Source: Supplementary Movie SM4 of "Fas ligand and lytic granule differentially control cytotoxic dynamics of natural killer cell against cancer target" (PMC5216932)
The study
The authors use live single-cell fluorescence microscopy to study how primary human natural killer (NK) cells, isolated from blood, interact with adherent human cancer cells (U-2 OS, from bone cancer) in co-culture.

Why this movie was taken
To follow NK-cell granules and protease activity in the target together. Large target cells express a FRET reporter, CFP and YFP joined by a peptide, most likely the one cut by caspase-8 (a sister movie uses a granzyme-B version). CFP is shown blue and YFP green; cutting the linker lowers YFP and raises CFP. Red is Lysobrite, an acidic-organelle dye used to mark lytic granules in the NK cells; NK cell bodies are otherwise not labelled. Single overlay panel, 20X objective. Printed clock is read as hours:minutes, 01:17 to 02:07, 26 frames, about 2 min apart. No scale bar.

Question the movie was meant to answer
How do the NK-cell granules behave around target cells, and does the reporter signal in the targets change over time, and when?

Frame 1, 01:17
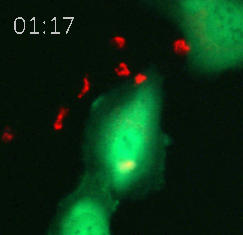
Blood-derived NK cells are moving among and touching adherent U-2 OS cancer cells, which still look intact. An NK cell carries perforin and granzymes in acidic lytic granules. In other work, recognising a target makes these granules converge on the microtubule-organizing centre, which then moves to the contact. Released perforin lets granzymes into the target, while death ligands such as FasL can instead activate caspase-8 through receptors. The target's reporter, probably the caspase-8 version, tests for that protease: cutting the linker ends FRET, so YFP falls and CFP rises.

Here all three targets are YFP-dominated, so the linker looks largely intact. The central target's CFP share is already about 15% higher than in the other two. This could be very early cleavage or ordinary variation between cells; one frame cannot decide. The central cell is still spread, with thin margins, and touches a neighbour. Lysobrite marks about seven separate granule groups outside the targets' bright bodies, probably one per unlabelled NK cell. Some are compact; two are drawn out, perhaps in elongated, crawling cells. One group lies at the central target's tip and another against a second target's edge, but proximity alone does not prove a synapse.

A Lysobrite patch also overlaps the central target's body. It may be granules of an NK cell lying above or below it, or the target's own acidic compartment; this frame cannot decide.

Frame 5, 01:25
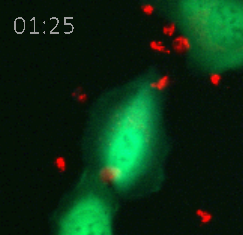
Most NK cells are still searching, but the central target has probably begun to cleave its reporter while one NK cell lies against its body. Its cytoplasmic CFP share climbs by roughly 7-11% between 01:17 and 01:25. The neighbour and second target stay level, which argues against bleaching or a change in illumination. The shift is too small to see easily, and all three cells remain spread and YFP-dominated.

Between frames about 2 min apart, most granule groups shift by a cell width or more and switch between compact and drawn-out shapes, as expected if the granules are carried along in crawling, deforming cells. The group at the central target's tip at 01:17 is gone by 01:19, and another reaches the tip by 01:24, so these contacts look brief, though the spacing makes identities uncertain.

One NK cell stays against the second target's edge throughout, suggesting adhesion, but its granules end up spread through a rounded outline rather than gathered at the contact. Stable attachment therefore has not visibly become granule polarisation.

The patch over the central target slides to its junction with the neighbour and partly emerges as a rounded body. This now favours an NK cell crawling over or under the target, rather than the target's own acidic compartment. That makes it a candidate trigger, though any contact before 01:17 is out of view.

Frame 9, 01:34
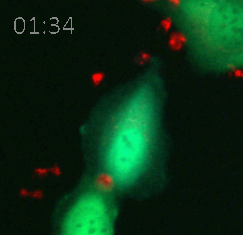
The central target's protease, probably caspase-8, is now active: its CFP share rises steadily, by about 13% since 01:25, while the neighbour and second target stay level. The change is slow, as when a small amount of active protease cuts a large reporter pool. It runs slightly ahead in the cytoplasm over the nucleus, as expected of a cytosolic protease.

One NK cell has settled at the junction between the central target and its neighbour, making it the best candidate for a killing contact. It shifts by no more than about its own width between frames. Its Lysobrite granules draw into a compact cluster by 01:27-01:29 and still lie toward the central target at 01:31, but by 01:34 they fill a rounded outline. This could be brief polarisation followed by dispersal, or the cell turning or shifting in focus; granule release cannot be seen here. The CFP rise was already under way when the cluster formed, so clustering at the junction did not start it.

Other contacts differ. The NK cell held at the second target's edge stays rounded with scattered granules. Another, possibly the one leaving the central target's tip, stretches along the second target's lower margin and moves on within minutes, as in scanning. The central target remains spread and forms small, short-lived edge protrusions, so it has not begun to collapse.

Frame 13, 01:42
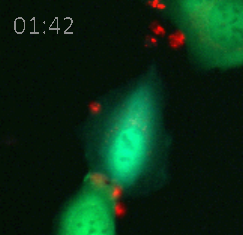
The central target keeps cleaving its reporter, probably through caspase-8, while an NK cell remains at its junction with the neighbour. The CFP share rises by about another sixth since 01:34 and is now plain to see, with the cytoplasm still ahead of the nucleus. It continues the earlier climb without a step. The neighbour and second target stay YFP-dominated and level, so the response is confined to one target.

The junction NK cell, if it is the same one, regathers its Lysobrite granules into a compact cluster by 01:36 while sliding along the junction toward its outer end. The cluster persists there through 01:42, so the dispersal at 01:34 was brief. Clustering fits a lytic synapse, but no granule release is resolved, and the cluster overlies the neighbour's thin edge as much as the central target's. In HeLa cells attacked by an NK line, caspase-8 reporter cleavage disappeared when the death receptor CD95 was removed (PMC6092488). If this really is the caspase-8 reporter, a death-receptor route is therefore at least as likely.

More NK cells reach the pair, at the junction and along both targets' margins. The central target remains spread, with only a slightly narrower tip, so protease activity precedes any collapse. The NK cell on the second target still adheres with scattered granules and no visible effect.

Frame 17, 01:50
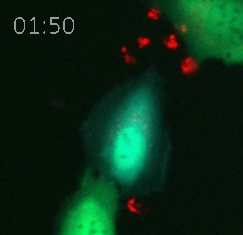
The central target's reporter keeps being cleaved even though NK cells have largely left it, so the protease, probably caspase-8, no longer seems to need a lasting contact. Its CFP share rises by about another fifth by 01:50, in both cytoplasm and nucleus, while the neighbour and second target stay YFP-dominated. The target still keeps its broad, thin margins, with no blebbing or rounding: the signal is running ahead of any visible collapse.

The junction loses its clustered granules by 01:44-01:45. One granule group then lies just outside the pair, ring-like and later crescent-shaped, as in a cell resuming crawling; it may be the attached NK cell, but identities are uncertain. The NK cell that touched the target's side margin at 01:40-01:42 leaves it and crawls along that side toward the tip. Departing cells still carry Lysobrite-positive granules, so complete degranulation is unlikely.

Faint perinuclear puncta inside the central target are probably its own acidic organelles. The second target begins to pull back its lower edge, which turns ragged, and the rounded NK cell slides along with that corner. Its CFP share does not rise, so this is more likely ordinary edge retraction than the start of killing.

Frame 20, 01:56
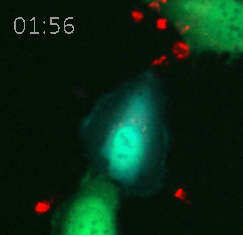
The central target's reporter is still being cleaved with no NK cell clustering its granules stably against it, which strengthens the idea that the protease, probably caspase-8, sustains itself once started. The CFP share climbs by about another 15% in the cytoplasm, with the nucleus trailing, and without an abrupt jump. The target is remodelling its edges: its tip shortens slightly, an angular lower corner becomes rounded, and a ruffle-like fold brightens along one side. It remains spread without blebs, so this is at most early retraction, and ordinary edge dynamics could explain it.

The NK cell that probably left the junction skirts the target's lower margin until 01:54, then moves off by 01:56, still carrying granules. The NK cell that had crawled up the target's side, as far as it can be followed, reaches the tip with drawn-out granules. The NK cell on the second target stays rounded; its granules now ring a dark centre, probably the nucleus, again without polarisation. That target withdraws its lower edge further, yet shows no CFP gain. A new NK cell approaches the neighbour from 01:54. Both other targets remain YFP-dominated, so cleavage is still confined to one cell.

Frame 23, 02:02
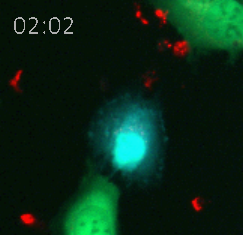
The central target now begins to collapse, more than 35 min after its CFP share began to climb, so reporter cleavage long preceded the shape change. Its tip shortens and its margin becomes beaded by 01:58-02:00. Between 02:00 and 02:02 the whole cell contracts, losing about a sixth of its footprint and leaving fine strands toward the neighbour that are probably retraction fibres. The edge changes at 01:56 therefore now look like real early retraction. This fits apoptotic contraction, probably with executioner caspases driving actomyosin and cutting adhesions, though neither is reported here.

The nuclear region appears to condense and turns strongly CFP-rich, hiding its nucleoli. Further cleavage probably contributes, but thickening and saturation could exaggerate the jump. The cell still retains reporter and Lysobrite puncta, arguing against gross membrane rupture.

The NK cell that reached the tip at 01:56 spreads its granules along it by 01:58 and follows as the tip recedes. Its Lysobrite signal drops by about a third between 01:56 and 02:02. This could be granule release, loss of acidity or granules leaving focus. It probably first touched this target around 01:40, after cleavage had begun, so it is unlikely to have started the process, but it may have helped to tip the cell into collapse. The NK cell on the second target still adheres, and both other targets remain YFP-dominated.

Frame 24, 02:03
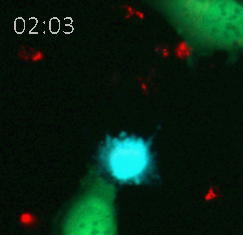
The central target rapidly rounds up within about 2 min, losing nearly half of its footprint, a far faster step than the preceding 40 min or so of gradual reporter cleavage. Its thin sheet pulls in mostly from the tip side, while the side by the neighbour hardly moves, so adhesions there probably let go last. A thin, bead-tipped strand is probably a retraction fibre, and the small knobs around the margin look like early blebs, though some may be folded remnants of the sheet. This fits apoptotic actomyosin contraction; in other work, caspase cleavage of ROCK1 is needed for such forceful contraction and blebbing (PMC8087448).

The cell still holds its reporter, so gross membrane rupture has not occurred. The bright core has widened as cytoplasm piles up, so the "nuclear condensation" noted at 02:02 was probably largely cell thickening; with saturation, it cannot measure further cleavage.

The NK cell near the old tip is left behind with dim, scattered granules, so collapse proceeds without visible granule clustering against the target. The neighbour and second target stay YFP-dominated.

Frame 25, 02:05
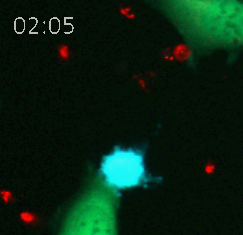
The central target is finishing its contraction, drawing most of the remaining thin sheet into a compact body. The fringe seen at 02:03 has largely been absorbed, so much of it was probably collapsing sheet rather than blebs. The few short knobs left could be blebs, but none has visibly pinched off as an apoptotic body.

The body also shifts toward the neighbour, suggesting that its last firm attachments lie there. A bead-tipped strand persists on the free side, while the older one toward the former tip has faded to isolated beads, as when retraction fibres thin or break. The cell still holds bright reporter, so gross membrane rupture has not occurred, but saturation hides any further cleavage.

No NK granules gather at the shrinking cell, and the NK cell near its old tip keeps its granules scattered. The NK cell on the second target still adheres, with granules in a ring. Both other targets remain YFP-dominated, so death has not spread, even to the touching neighbour.

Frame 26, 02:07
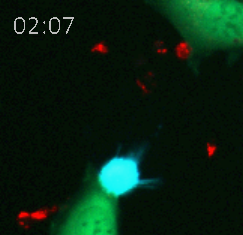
The central target completes its rounding, becoming a smooth, compact body pressed further against the neighbour. Its marginal knobs disappear, so they were probably mostly collapsing sheet, although blebs that retracted within 2 min would look the same; no apoptotic bodies have separated. Straight strands still run from the free side, and a faint fan points to the former tip, so residual attachments probably remain there too, pulled taut by contraction. The cell keeps its bright reporter, which argues against gross membrane rupture by the movie's end.

No NK granules cluster at the dying cell. Two granule groups converge and stretch toward the neighbour's edge, as if NK cells were crawling to a new target, but no synapse is evident. The NK cell on the second target still adheres, and both other targets remain YFP-dominated.

Overall, the CFP gain began by about 01:25, while an NK cell lay against the target but before its granules clustered at the junction, and collapse followed some 35-40 min later. This order supports NK-triggered apoptosis, but it does not single out granule release as the cause; death-receptor signalling, or a contact before the clip began, would fit as well.

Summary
NK cells crawl between targets carrying acidic lytic granules. At a productive contact they can deliver granzymes or engage death receptors, and the target's reporter tests for the resulting protease, probably caspase-8. From 01:17 to 01:25, most NK cells made brief contacts, but one lay over or under the central U-2 OS target, and that target's CFP share was already creeping up by 7-11%. That NK cell then settled at the junction with a neighbour. Its granules clustered at 01:27-01:31, dispersed at 01:34, then regathered from 01:36 to 01:42. The central target's CFP share climbed without a step throughout, about 20% above its start by 01:34, 40% by 01:42 and roughly doubled by 02:00, and kept rising after the clustered granules left at 01:44-01:45. Another NK cell crawled up the target's side, reached its tip at 01:56 and dimmed as its granules scattered. The target stayed spread until its edges retracted at 01:58-02:00, contracted sharply by 02:02-02:03, and became a smooth ball on taut strands by 02:07. This fits apoptosis without gross membrane rupture. The other two targets kept a steady, YFP-dominated reporter; the second only withdrew its lower edge.

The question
The movie answers this partly. Granules mostly travel with scanning NK cells, but at the junction they cluster near the central target (01:27-01:31, then 01:36-01:42). That target's reporter changes from the first 8 min of the clip, before the clustering, and is easy to see by 01:40; the other two targets stay level and exclude general bleaching. The 01:17, 01:34 and 01:56 frames show the shift, and 02:03 and 02:07 show collapse; saturation makes late values unreliable. Granule release is not resolved. If the reporter is the caspase-8 version, a death-receptor route is at least as likely, since in HeLa cells attacked by an NK line its signal depended on CD95 (PMC6092488). The protease's identity rests on an uncertain label, and this is one responding cell.

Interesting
1. The junction NK cell lay next to two targets, yet only the central one responded, and its response began before the granules clustered there. The trigger may have been the earlier contact over its body, or one before the clip. The selectivity and order are clear in this one case; the cause is unknown. Test: start imaging before first contact, label the NK centrosome and membrane in 3D, and compare death-receptor and caspase-8 levels in the targets.

2. A rounded NK cell stayed against the second target for 50 min without lasting granule polarisation or target cleavage. In a sister movie, an NK cell likewise stayed on a target for about 48 min with no reporter change, so adhesion alone does not suffice. These cells may be inhibited, exhausted or unhealthy. I am confident of the persistence, not the reason. Test: add calcium and viability dyes, and block inhibitory KIR receptors.

3. Cleavage ramped up for 35-40 min, well beyond the loss of clustered granules, before collapse came as an abrupt step. In another sister movie, NK granules scatter at the contact, CFP rises within about 2-4 min, and the target collapses about 15 min later. The slower course here may mean a weaker or different trigger, such as death receptors, amplified until executioner caspases pass a threshold. The late tip contact could also have hastened the end. I am confident of the order, not the route. Test: pair this reporter with caspase-3 and mitochondrial-permeabilisation reporters, with caspase inhibitors, perforin loss or FasL/TRAIL blockade.

